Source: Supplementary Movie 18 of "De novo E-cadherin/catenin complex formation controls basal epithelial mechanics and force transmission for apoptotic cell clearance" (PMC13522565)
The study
The authors make some cells of early zebrafish embryos apoptotic by mosaic expression of the pro-apoptotic protein Bax, film live how the outer surface epithelium interacts with them, and test the role of E-cadherin and its partner catenins.

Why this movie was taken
It compares the movement of apoptotic targets in two embryos, labelled control (left) and α-catenin morpholino injected (right). α-catenin links the cadherin complex to F-actin. Earlier work by the group described epithelial protrusions that engulf targets and others that push them. Cyan is Lifeact-GFP (F-actin); red is Lyn-tdTomato, a plasma membrane marker co-expressed with Bax in the apoptotic cells. Yellow circles and lines are added tracking marks, presumably on selected apoptotic targets. Confocal imaging; the printed clock, read as h:min:s, runs from 00:00:00 to 02:00:42, apparently about 90 s per distinct frame. Scale bar length is not given in the available text.

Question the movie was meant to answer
How do apoptotic targets move over time in the control and α-catenin morpholino embryos, and do the two differ?

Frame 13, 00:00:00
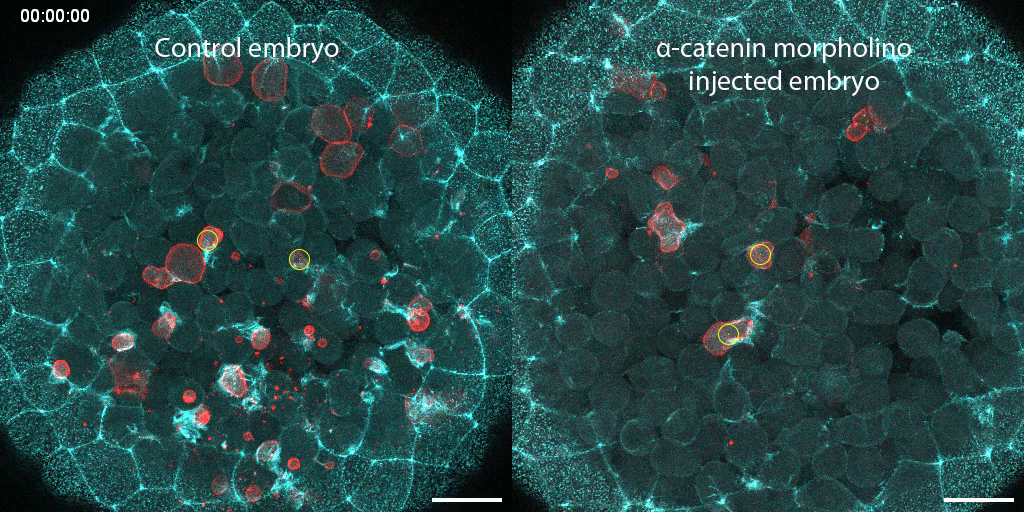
The early zebrafish embryo must clear dying cells before it has professional phagocytes, and its surface epithelium takes on the job. This thin sheet covers the loosely packed deep cells. Earlier work showed that its cells extend actin-driven protrusions from their basal side: phagocytic cups engulf targets, while "epithelial arms" push them along, probably spreading them among more epithelial cells. Pushing needs force transmission, and α-catenin, which couples cadherin–β-catenin to F-actin, is a candidate link; its depletion tests whether targets still travel.

At the start, the epithelium looks continuous in both embryos: where the optical section cuts the curved surface, Lifeact outlines polygonal cells with apical actin puncta. Centrally the section passes beneath it, through rounded deep cells separated by dark, probably fluid-filled gaps. The control's Bax-expressing cells range from large and smooth-edged, perhaps early in death, to shrunken bodies and fragments. The morphant has fewer targets, so the targets available to push differ from the outset. Dense F-actin tufts abut several targets in both embryos, including the lower tracked one in the morphant, so α-catenin depletion has not abolished actin assembly near them. Whether these tufts are cups, arms or the target's own cortex, and whether they move anything, one frame cannot tell.

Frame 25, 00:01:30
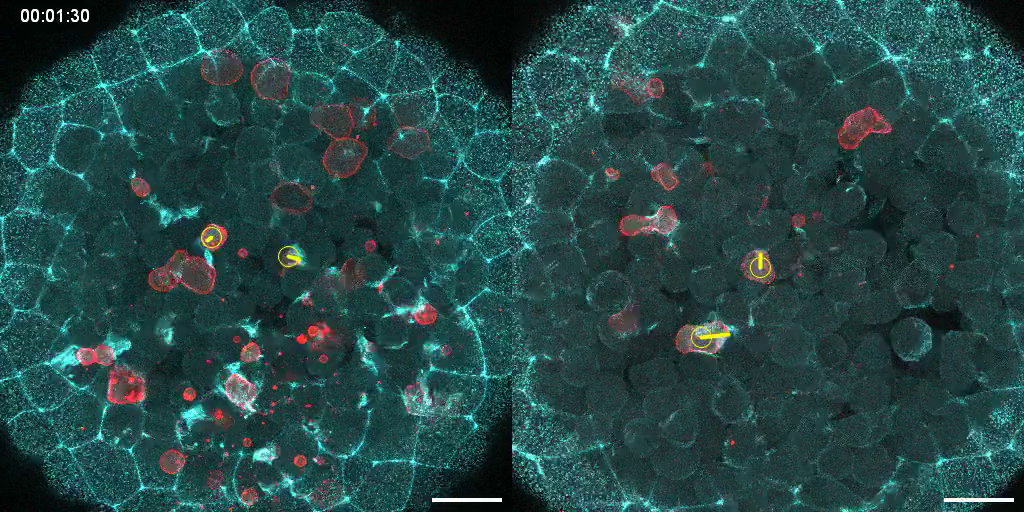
Targets are already moving in both embryos, and over this first interval the largest tracked step belongs to the morphant. Its lower target travels roughly two-thirds of a deep-cell diameter, and its upper one about a third. One control target moves about a quarter; the other barely shifts. So α-catenin depletion has not immobilised targets, although one interval and four tracks cannot compare the groups.

In the two fastest-shifting cases with clear F-actin, the morphant's lower target and the control's right-hand one, dense actin lies on the trailing side. That fits an epithelial arm pushing from behind, but a contractile rear in the dying cell itself would look similar.

Near the control's margin, two untracked targets now touch, with actin tufts on their outer flanks; if these are the two previously separate bodies, opposing protrusions may have driven them together. Tufts elsewhere appear or change shape within 90 s, so this actin is highly dynamic, while the epithelial junction network stays largely in place.

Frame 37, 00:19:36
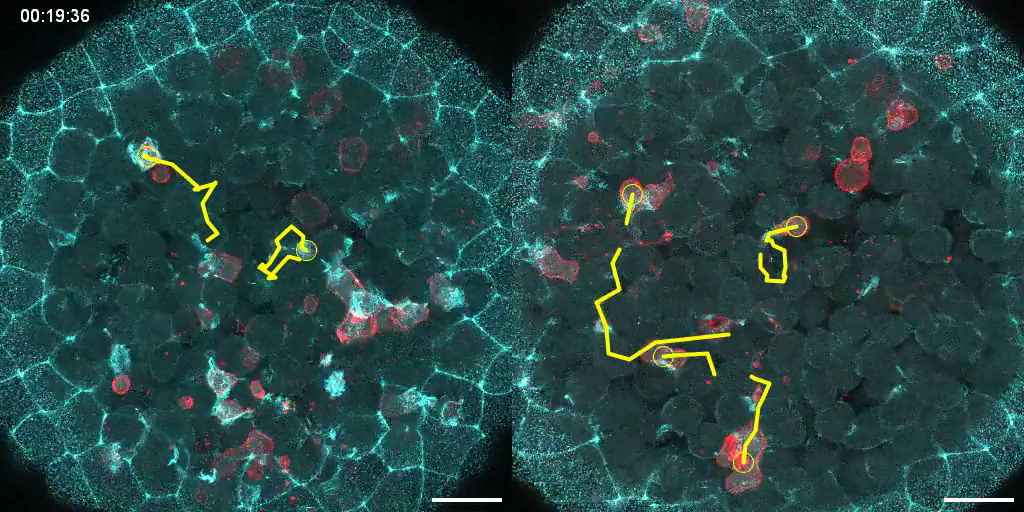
Targets in both embryos now travel over several cell diameters, so α-catenin depletion has not stopped transport here. The morphant's fastest target covers roughly five deep-cell diameters of path in about 15 min, with a sharp turn, before its track ends. A new track starts close by, perhaps on the same body, and two other newly tracked targets also move steadily. The epithelial junction network hardly shifts, so whole-embryo drift cannot explain this.

Direction is irregular in both embryos. One control target moves net about two diameters toward the margin, while the other loops back almost to its start, as if pushed from successive sides. Dense actin trails the control's outward-moving target and, around 10 min, the morphant's runner. That repeats the pattern expected of epithelial arms, though a contractile rear in the target remains possible.

By the end, actin surrounds the control's outward-moving target, possibly a closing cup. Actin also spreads over a large control target near the margin before it leaves the plane, through engulfment or displacement.

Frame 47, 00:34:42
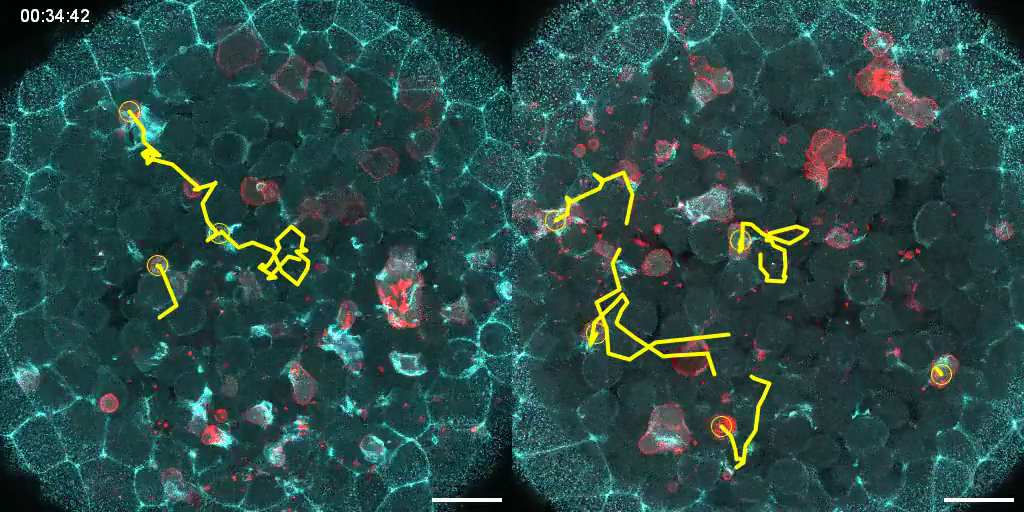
Transport runs in stops and starts in both embryos: targets linger, then move off in a new direction, as expected if separate actin protrusions act on them in turn. The control's outward target stays near one spot for about 10 min, wrapped in actin, then advances roughly one deep-cell diameter, leaving the dense actin behind it. That weakens my reading of a closing cup and favours pushing. The second control target breaks out of its loop and runs more than two diameters, with actin again trailing.

The morphant's lowest target likewise stalls, then turns back with dense actin behind it; its upper-left target travels about two diameters. So pushing-like episodes persist after α-catenin depletion, perhaps through residual protein, other linkages or the target's own contractility.

A large untracked control target is flanked by a long actin-rich streak, then acquires bright internal membrane clumps. That suggests breakdown of the dying cell, or fragments inside another cell.

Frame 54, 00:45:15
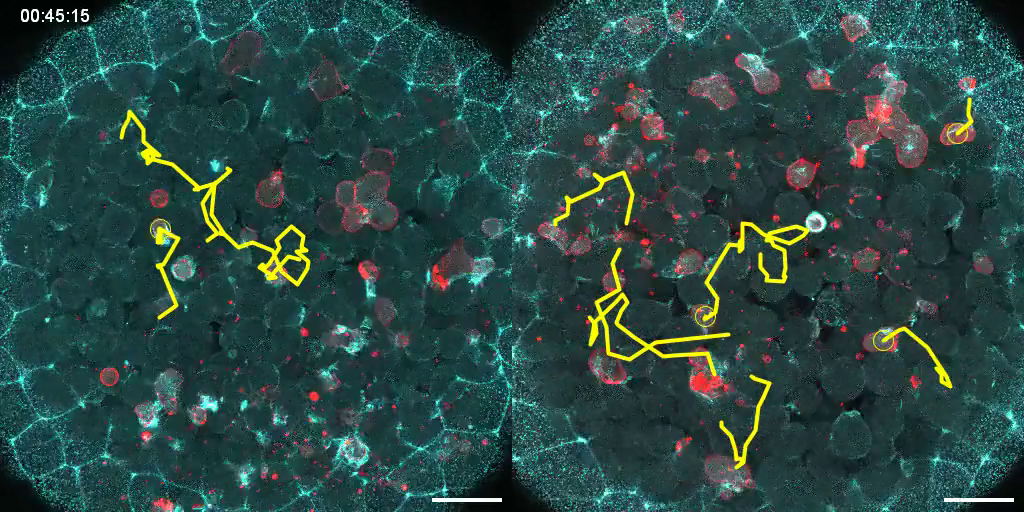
Pushing appears to give way to engulfment in the control. Its outward target slips back about two-thirds of a deep-cell diameter as dense actin coats it all round; its track ends at about 41 min, when the membrane body is no longer seen, and the leftover actin then thins. Its second target turns sharply and runs about two diameters, partly along the route the first took in the opening minutes, then a compact actin ring encloses it at about 44 min and shrinks to a small spot. Both sequences are expected of a closing phagocytic cup, though internalisation is not resolved and either body could have left the plane. The remaining left target advances with actin behind it, then slows as actin wraps it. The large clump-filled target becomes enclosed in actin and leaves a compact membrane-bright body beside a paler one, consistent with its breakdown.

In the morphant, two tracked targets each run about two diameters, the central one mostly between 38 and 41 min, both with actin trailing. A bright actin ring also forms around a small untracked body, so neither pushing-like movement nor cup-like actin is abolished. The morphant now shows clearly more marked bodies than the control, through continuing death, slower clearance or changing depth.

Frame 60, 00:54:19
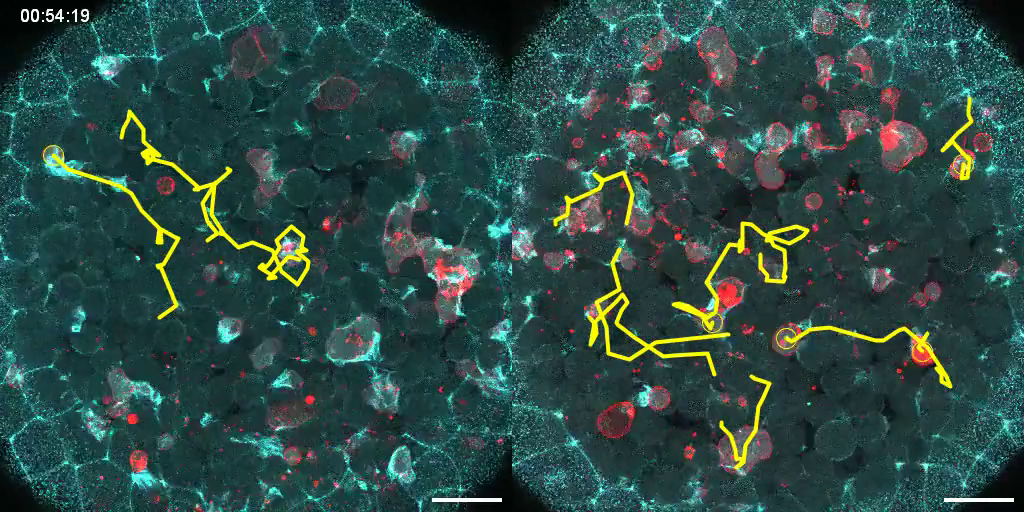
Directed transport is now clearest in the control, yet similar runs continue in the morphant. The control's remaining tracked target travels about three to four deep-cell diameters to the margin in 9 min, nearly straight and without pausing. From about 48 min an elongated actin streak trails it, as expected of an extending epithelial arm.

In the morphant, one tracked target runs two to three diameters with actin mostly behind it, then slows. A large untracked, membrane-bright body moves about as far after dense, fan-like actin forms at its rear around 48–50 min. The central tracked target reverses and ends near its start, so its movement yields little net dispersal. α-Catenin depletion therefore has not abolished pushing-like transport here, although straightness may differ.

The morphant's actin-ringed body keeps its coat until about 51 min, then a similar-sized membrane-marked body remains without it. Phagosomes typically shed actin after closure, so uptake probably finished, though an abandoned cup is possible.

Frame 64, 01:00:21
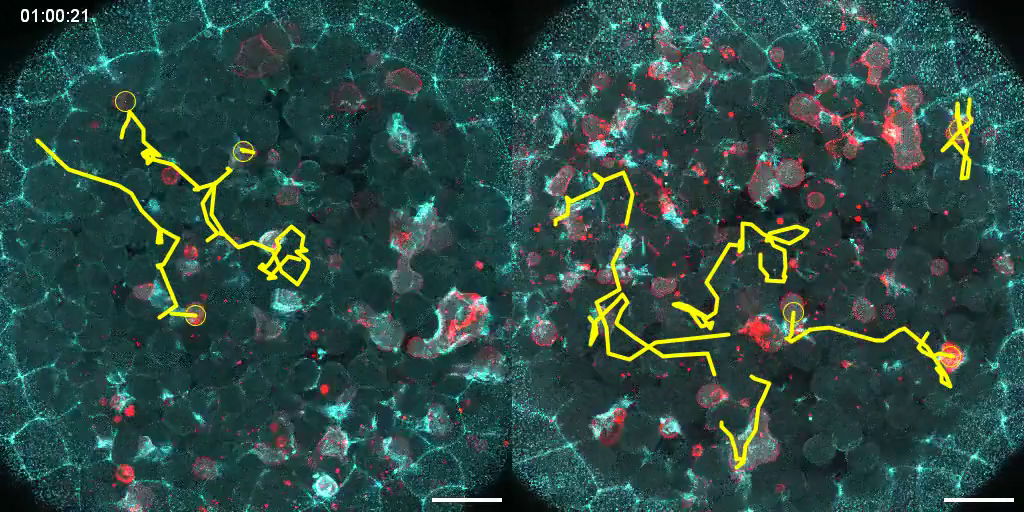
Transport becomes local in both embryos, with little directed travel. The control's outward target advances a little further, then its track ends under the marginal epithelium, through uptake or leaving the plane. One newly tracked control target hardly moves, and another covers about half a deep-cell diameter. In the morphant, the upper-right target goes about one and a half diameters toward the margin, then falls back partway; the earlier runner stalls for several minutes, then turns sharply with actin behind it. Last interval's straighter control transport may therefore have been one episode rather than a stable difference.

Push-like actin remains transient: beside an untracked control target it shifts from one flank to the trailing side as the body moves almost a diameter, then fades. A clump-filled control body develops a thick actin border and deep concavity around a neighbouring deep cell, so either its cortex still contracts or a living host cell carries the debris. The morphant's membrane-bright body loses its smooth outline and turns granular, probably fragmenting, which would leave smaller pieces to engulf.

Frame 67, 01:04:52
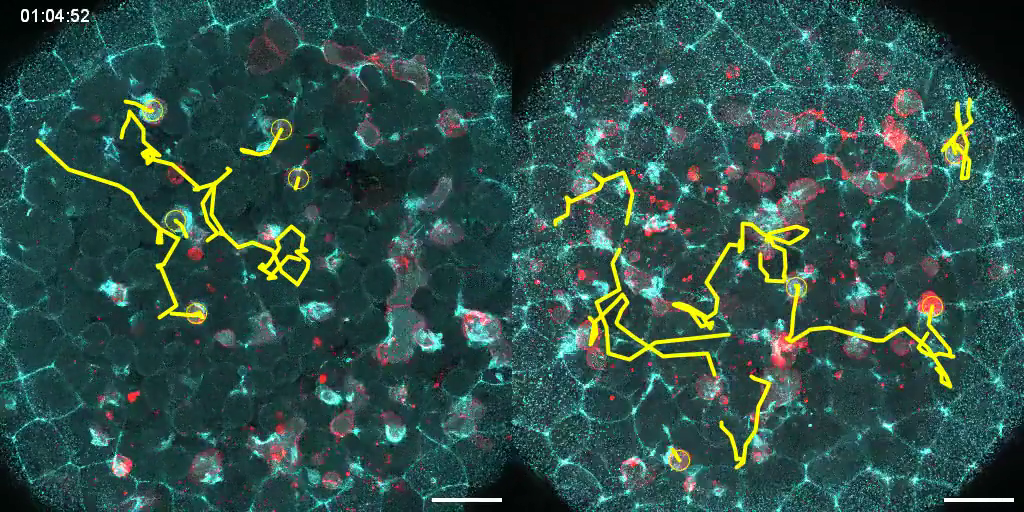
Short pushes dominate in both embryos, and the control is moving again after its quiet spell. The control's upper-left target barely moved until dense actin formed on its marginal side, then travelled almost a deep-cell diameter inward, away from that actin. Another goes just over one diameter, and a third shifts about half with an actin arc behind it.

The morphant shows the same pattern. Its lower target advances nearly one diameter with an actin tuft on its trailing side throughout. The central target jumps in 90 s, then stalls, and the right-hand one moves over one diameter. α-Catenin depletion still has not abolished push-like actin.

The control's clump-filled body loses its deep concavity and becomes compact, consistent with contraction or uptake. Actin gathers on the morphant's granular debris, perhaps for engulfment. The morphant's section now cuts more of the epithelium, exposing junctions over former deep-cell areas, so its apparent loss of targets is not evidence of clearance.

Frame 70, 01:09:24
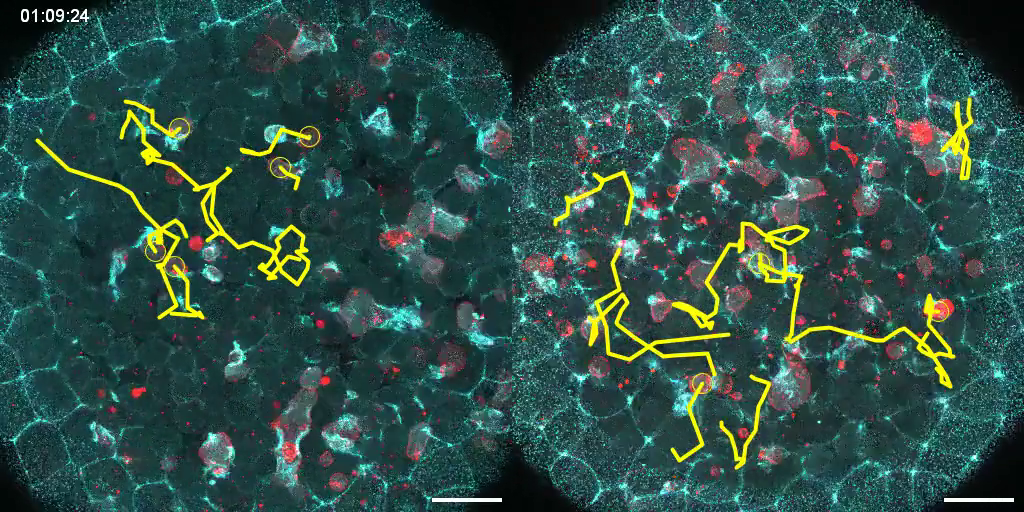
Pushing-like transport continues in both embryos, and this interval's longest tracked run belongs to the morphant. Its lower target, after a short sidestep, travels about two deep-cell diameters inward over the last 3 min, with dense actin gathering behind it and spreading into a broad patch as it stops beside another dying cell. The morphant's central target retreats about one diameter into its old loop, its actin moving from the leading to the trailing side as the run starts; the right-hand one barely moves.

In the control, the lower target reverses and covers over one diameter, leaving an elongated actin streak along its path, as expected of an epithelial arm. The upper target jumps within 90 s, then stalls. Two control targets finish close together, so uncoordinated pushes can gather corpses as well as disperse them.

More deep targets are again visible in the morphant, supporting focal depth rather than clearance as the reason for their earlier loss. Its elongated membrane debris thins into beaded threads, probably continued fragmentation.

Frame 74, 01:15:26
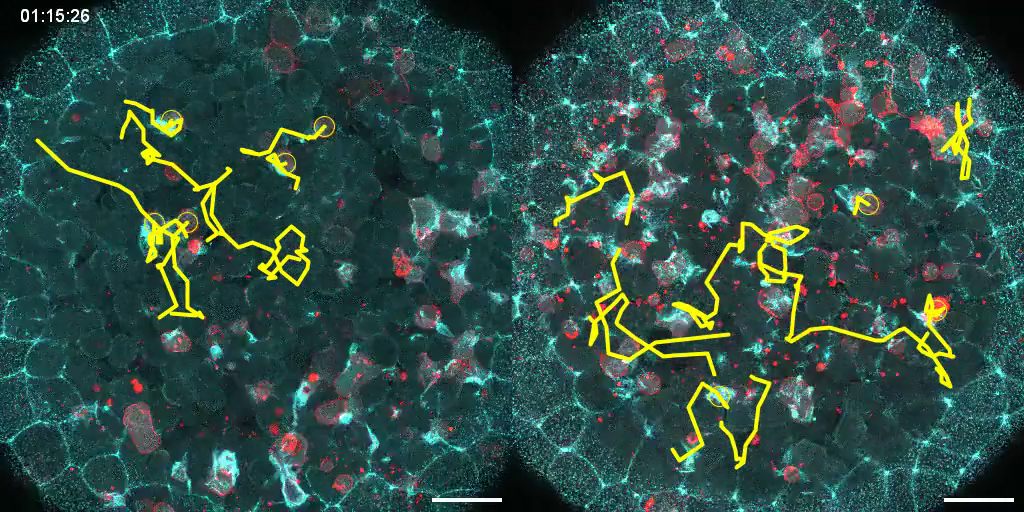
Pushing becomes short-range in both embryos, and actin now tends to gather around targets that stay put. The clearest transport is in the control, where the two neighbouring lower targets move roughly a deep-cell diameter in the same direction during the last 3 min. Dense actin pools between and behind them, so one protrusion, or several close together, may have pushed both corpses.

Cup-like actin also appears in both. Actin wraps the control's upper-left target as it stalls. Around an untracked control body, an actin ring thickens into a dense mass as its membrane signal fades, consistent with engulfment or loss from the plane. The morphant's lower target shifts about half a diameter away from its actin, which then covers it. Its central track ends beside an actin tuft, so its fate is unresolved; its right-hand and newly tracked targets barely advance.

More rounded dying cells crowd the morphant's upper region, through new death or changing depth; mixed crowding and stalling cannot be attributed to α-catenin loss here.

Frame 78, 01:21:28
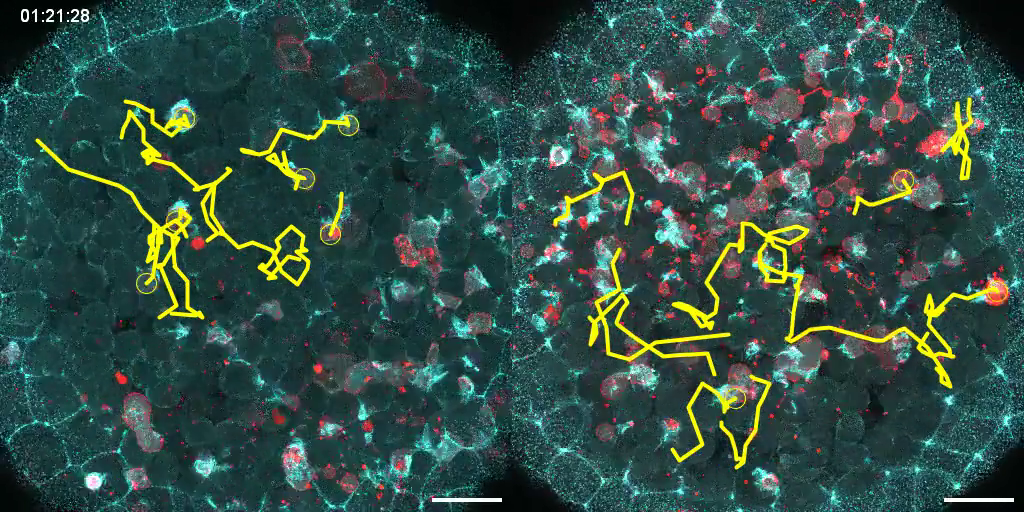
Directed pushing resumes in both embryos, and in the control it separates two neighbouring corpses. One stays close by while the other travels about one and a half deep-cell diameters, with its fastest step around 01:20 as an elongated actin streak stretches behind it. An epithelial arm would produce this, so the earlier gathering was temporary. A newly tracked control target moves almost one diameter in 3 min. Another jumps half a diameter in 90 s, then stalls.

The morphant again matches these movements. Its right-hand target travels over one diameter to the margin with actin trailing around 01:20, and another advances almost one diameter in a single step, leaving an actin streak behind. Its lower target hardly moves. Corpses can therefore still be driven outward after α-catenin depletion.

Cup-like actin persists in both embryos. It wraps the control's stalled upper-left target, and compact actin-rich bodies appear near each margin, probably during engulfment. Dying cells and fragments now crowd the morphant's section, which may obstruct some targets, though ongoing death or changing depth could explain their abundance.

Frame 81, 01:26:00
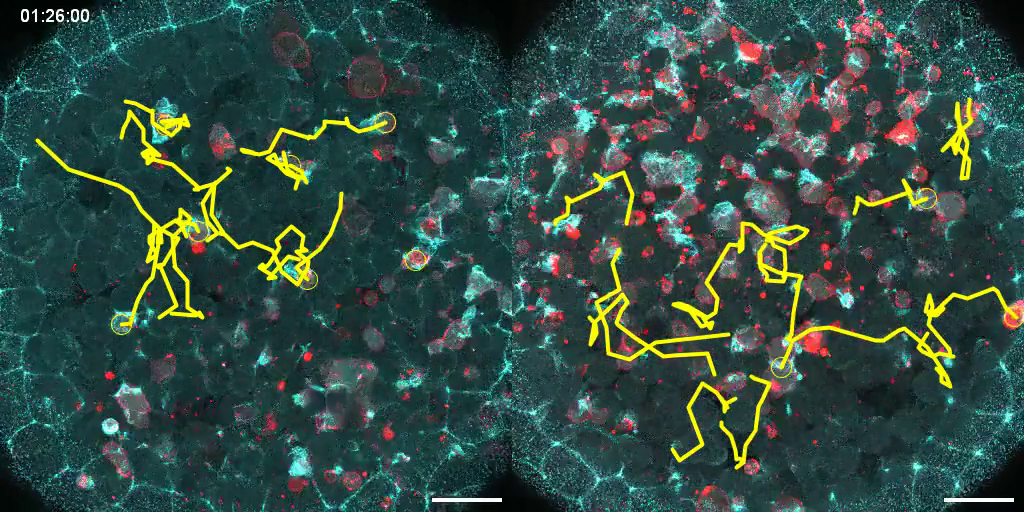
Pushing now moves more of the tracked corpses in the control than in the morphant, although few targets are tracked in each embryo. The control's right-central target covers almost two deep-cell diameters, running inward, then turning as dense actin builds on its trailing side, as expected if successive protrusions push from different sides. The lower-left one travels more than a diameter, mostly in the first 3 min, then slows with actin around it. Another advances about one diameter outward with actin behind it. The actin-wrapped upper-left target still shifts about half a diameter, so its coat has not yet led to visible clearance.

In the morphant, the marginal target moves most of a diameter, leaving an actin streak, and reaches the edge of the field, so later travel would be missed. The upper-right target moves slightly less, with actin on its trailing flank while a larger dying neighbour shifts ahead of it. One push may therefore displace both, and crowding could shorten movements independently of α-catenin loss.

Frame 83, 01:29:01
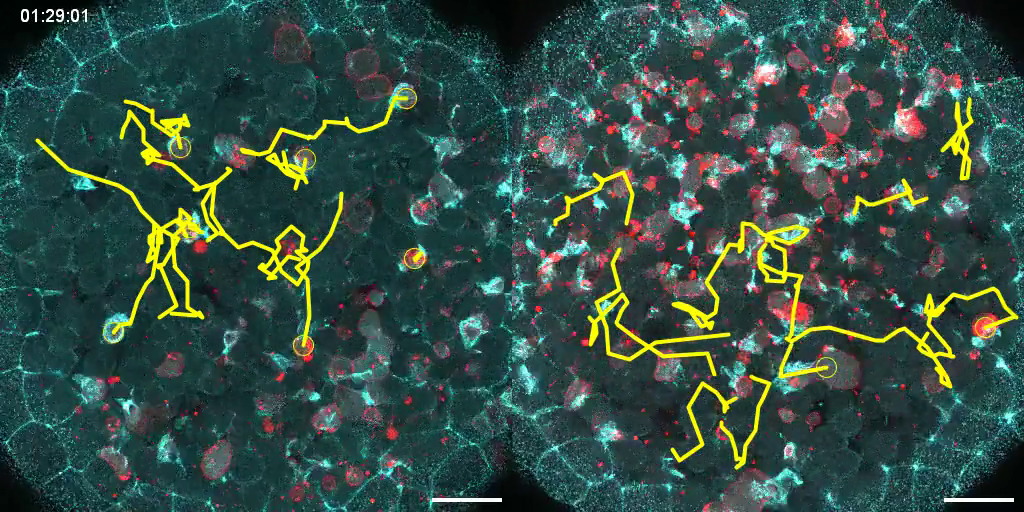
Pushing carries targets outward and inward in both embryos. The control has the longest run: its right-central target travels about two deep-cell diameters in nearly equal steps, with an actin streak stretched behind it at 01:27:30, as expected of a sustained epithelial arm. The upper-right target moves about one diameter toward the margin, mostly in the first 90 s, with dense actin trailing. The upper-left target also moves most of a diameter and leaves its bulky actin coat, so my cup-like reading there now looks less likely than pushing. The lower-left target barely moves as actin brightens around it.

The morphant's movement is more abrupt. Its central target is a large, pale, elongated dying cell that shifts little for 90 s, then rounds up and jumps just over one diameter, leaving a broad streak of dense actin where it had been. The rounding leaves room for the target's own contraction as well as a push. Its marginal target pauses, then turns back inward most of a diameter. α-Catenin depletion therefore still permits fast, actin-associated transport. The third track ends without showing whether that corpse was engulfed.

